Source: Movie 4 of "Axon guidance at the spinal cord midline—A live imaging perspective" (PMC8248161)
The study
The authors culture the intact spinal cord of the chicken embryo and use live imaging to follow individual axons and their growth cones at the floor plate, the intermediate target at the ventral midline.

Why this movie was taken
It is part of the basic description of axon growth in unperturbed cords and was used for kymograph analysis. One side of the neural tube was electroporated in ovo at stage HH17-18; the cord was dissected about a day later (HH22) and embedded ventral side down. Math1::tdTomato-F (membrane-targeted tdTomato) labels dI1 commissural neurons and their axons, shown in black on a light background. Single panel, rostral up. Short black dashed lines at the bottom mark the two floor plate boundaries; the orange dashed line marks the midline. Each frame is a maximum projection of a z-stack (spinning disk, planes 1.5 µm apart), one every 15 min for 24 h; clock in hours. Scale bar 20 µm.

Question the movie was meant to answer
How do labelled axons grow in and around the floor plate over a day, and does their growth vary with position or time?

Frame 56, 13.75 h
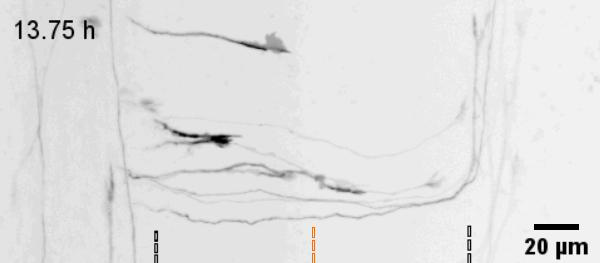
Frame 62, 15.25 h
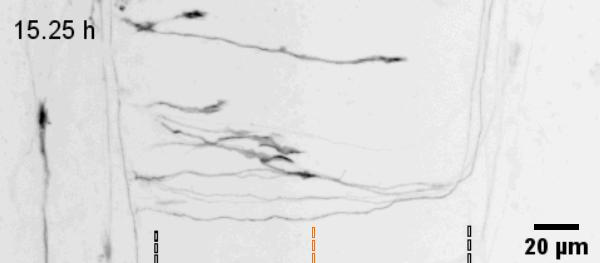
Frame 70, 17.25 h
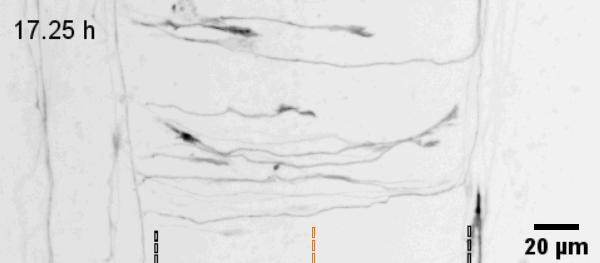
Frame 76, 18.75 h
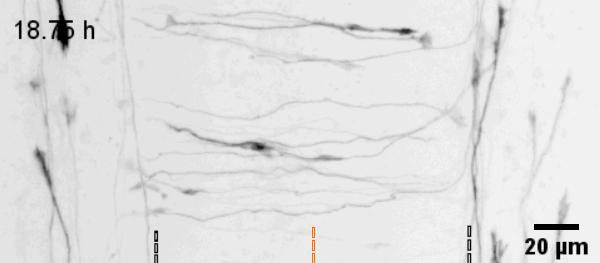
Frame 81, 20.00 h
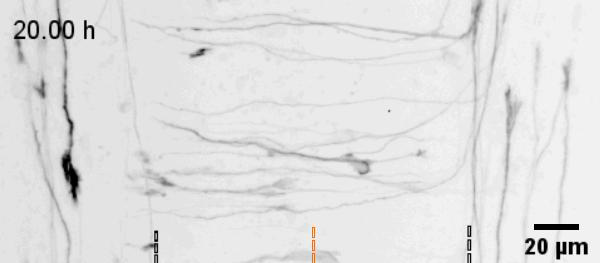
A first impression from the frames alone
Several axons hesitate in the same zone just past the midline. Seen: at least four commissural cones slow, stall or change direction roughly 20-25 µm past the midline, well before exit: the caudal axon of the U-shaped pair (to 13.00 h), the former star-shaped cone (about 13.5-14.0 h), a rostral axon (about 17.75-18.25 h) and the strongly labelled cone that forms a hook (20.00 h). They enter at different levels and times. Inference: a local change in cues or substrate, or a fixed delay after midline contact while receptors are remodelled, could slow cones here. The background names only the midline and the two borders as landmarks. Other axons pass without stopping, so the zone would be a bias rather than a barrier.

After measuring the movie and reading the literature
Brief growth pauses just past the midline
Three of 19 tracked axons in this cord pause for 30-45 minutes about 25 micrometres past the midline of the spinal cord, but a shared stopping zone is not established: most axons pass through, evidence from three other recordings is mixed, and the paper already describes stop-and-go growth.

The decisive test, dwell against position in many cords with a known midline, could not be run, and the tests that could be run are mixed. What is secure is narrower: 3 of 19 tracked commissural axons in this cord advance almost nothing for 30-45 min at about 19-27 um past the marked midline. They are the caudal axon of the U-shaped pair, the former star-shaped cone and a rostral axon. Drift is too small to explain this. The fourth case is doubtful: when the hook appears in frame 81, the bright axon's tip continues from x 368 to 408 and 420, leaving a curled piece that may be a split branch or another cone. That axon's lasting arrest is about 50 um past the midline.

Is there a shared zone? Dwell around 25 um was raised (18.8 versus 14.1 min per 8 um), but over all positions the evidence is borderline: family-wise p 0.055 with steps shuffled, 0.19 with their order kept. It rests on the three paused axons; 14 of 19 make no slow step there, and one cone spends about an hour just before the midline instead.

Movie 9 has its greatest excess at the same nominal position (p 0.003 there; family 0.04-0.10), but its midline is unmarked, cones are slow in many places and an 8 um error removes the match. Movies 2 and 5, with marked midlines, show no average excess (8 and 3 axons), although one Movie 2 axon pauses at about 21-25 um. The three other movies pooled give p 0.013-0.021 at 25 um but 0.24-0.48 over all positions; all four pooled, 0.013-0.037. These favour a bias, so it is not excluded.

The best explanation is ordinary stop-and-go growth with a chance concentration of pauses (about 65%). Cause is untested: these movies label no cue, receptor or floor-plate cell, and contact and splitting at pauses were not scored. Robo1 delivery in the second half, reported in chick, is compatible only.

The source paper already reports the ordinary part: random acceleration-deceleration pulses, equal time in both halves for 298 axons, and speed plotted against position with scattered minima. Its 'did not pause' contrasts with stalls of hours, so pauses of 30-45 min fit its saltatory description (inference). I found no narrow zone in what I read there or in the related papers I opened. Only the unproven position bias is left as new; the 298 existing traces could settle it.

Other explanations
Local substrate or cue boundary about 25 um past the midline: about 18%. For: position coincidence in this movie and nominally in Movie 9. Against: no average excess in Movies 2 and 5; 14 of 19 axons unaffected here. No cue or floor-plate cell label in these movies, so untested.
Fixed delay after midline contact: about 5%. Pause onset came roughly 0.4, 1 and 0.65 h after crossing in the three axons (inferred from the tracks); not separable from position at 15 min sampling. Robo1 is reported to reach the surface in the second half of the floor plate: compatible, untested.
Contact with a neighbour, or transient splitting, as the sole cause: about 10%. Followers overlap or adjoin the paused cones at frames 52-53, 57 and 72-73; the paper finds 80% of cones split transiently. The needed test, contact or splitting at pauses against non-pauses, was not run.
Drift or misreading for the three pauses: unlikely, about 2%. 2 um of added jitter kept the peak at 22.5-25 um in 19 of 20 runs.

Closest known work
Nearest: PMC8248161, the source (passages read, Figures 7 and 8 viewed). Same: this movie, saltatory growth, speed against position. Left as new: only the unproven position bias.
PMC7775108 (passages read): chick open-book live imaging; 9% of control growth cones stall; exploratory splits; PlexinA1 sorted in the first half and Robo1 in the second (citing Pignata 2019, not opened). Differs: no zone of slowing in the passages read.
PMC10617602 (passages read): same intact-cord assay, crossing time and exit behaviour. Differs: no position-resolved speed in the passages read.
PMC3507651 (passages read): zebrafish CoPA midline crossing, analysed at a fixed stage; not a speed study.

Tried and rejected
Shuffle and order-preserving nulls; removal of first-reader axons; +/-2 um jitter; midline shifts in Movie 9. Movies 9 and 2 were read with hidden axis offsets, but Movie 9 had been looked at undisguised first, and the main movie was read knowing the hypothesis. Row-band kymographs showed no obvious shared vertical band at 20-28 um, although short dark marks occur there in single bands; thick-pixel occupancy fell from -20 to +40 um without a peak, but it is dominated by label brightness and did not recover the visible pauses, so it does not count against the zone. The first drift script failed, rerun in a check. A possible second follower near the star-shaped cone, the curled piece and several faint axons were left out. Not run: contact or splitting at pauses; whole-population dwell with a bright-field midline; tracking of Movie 1.

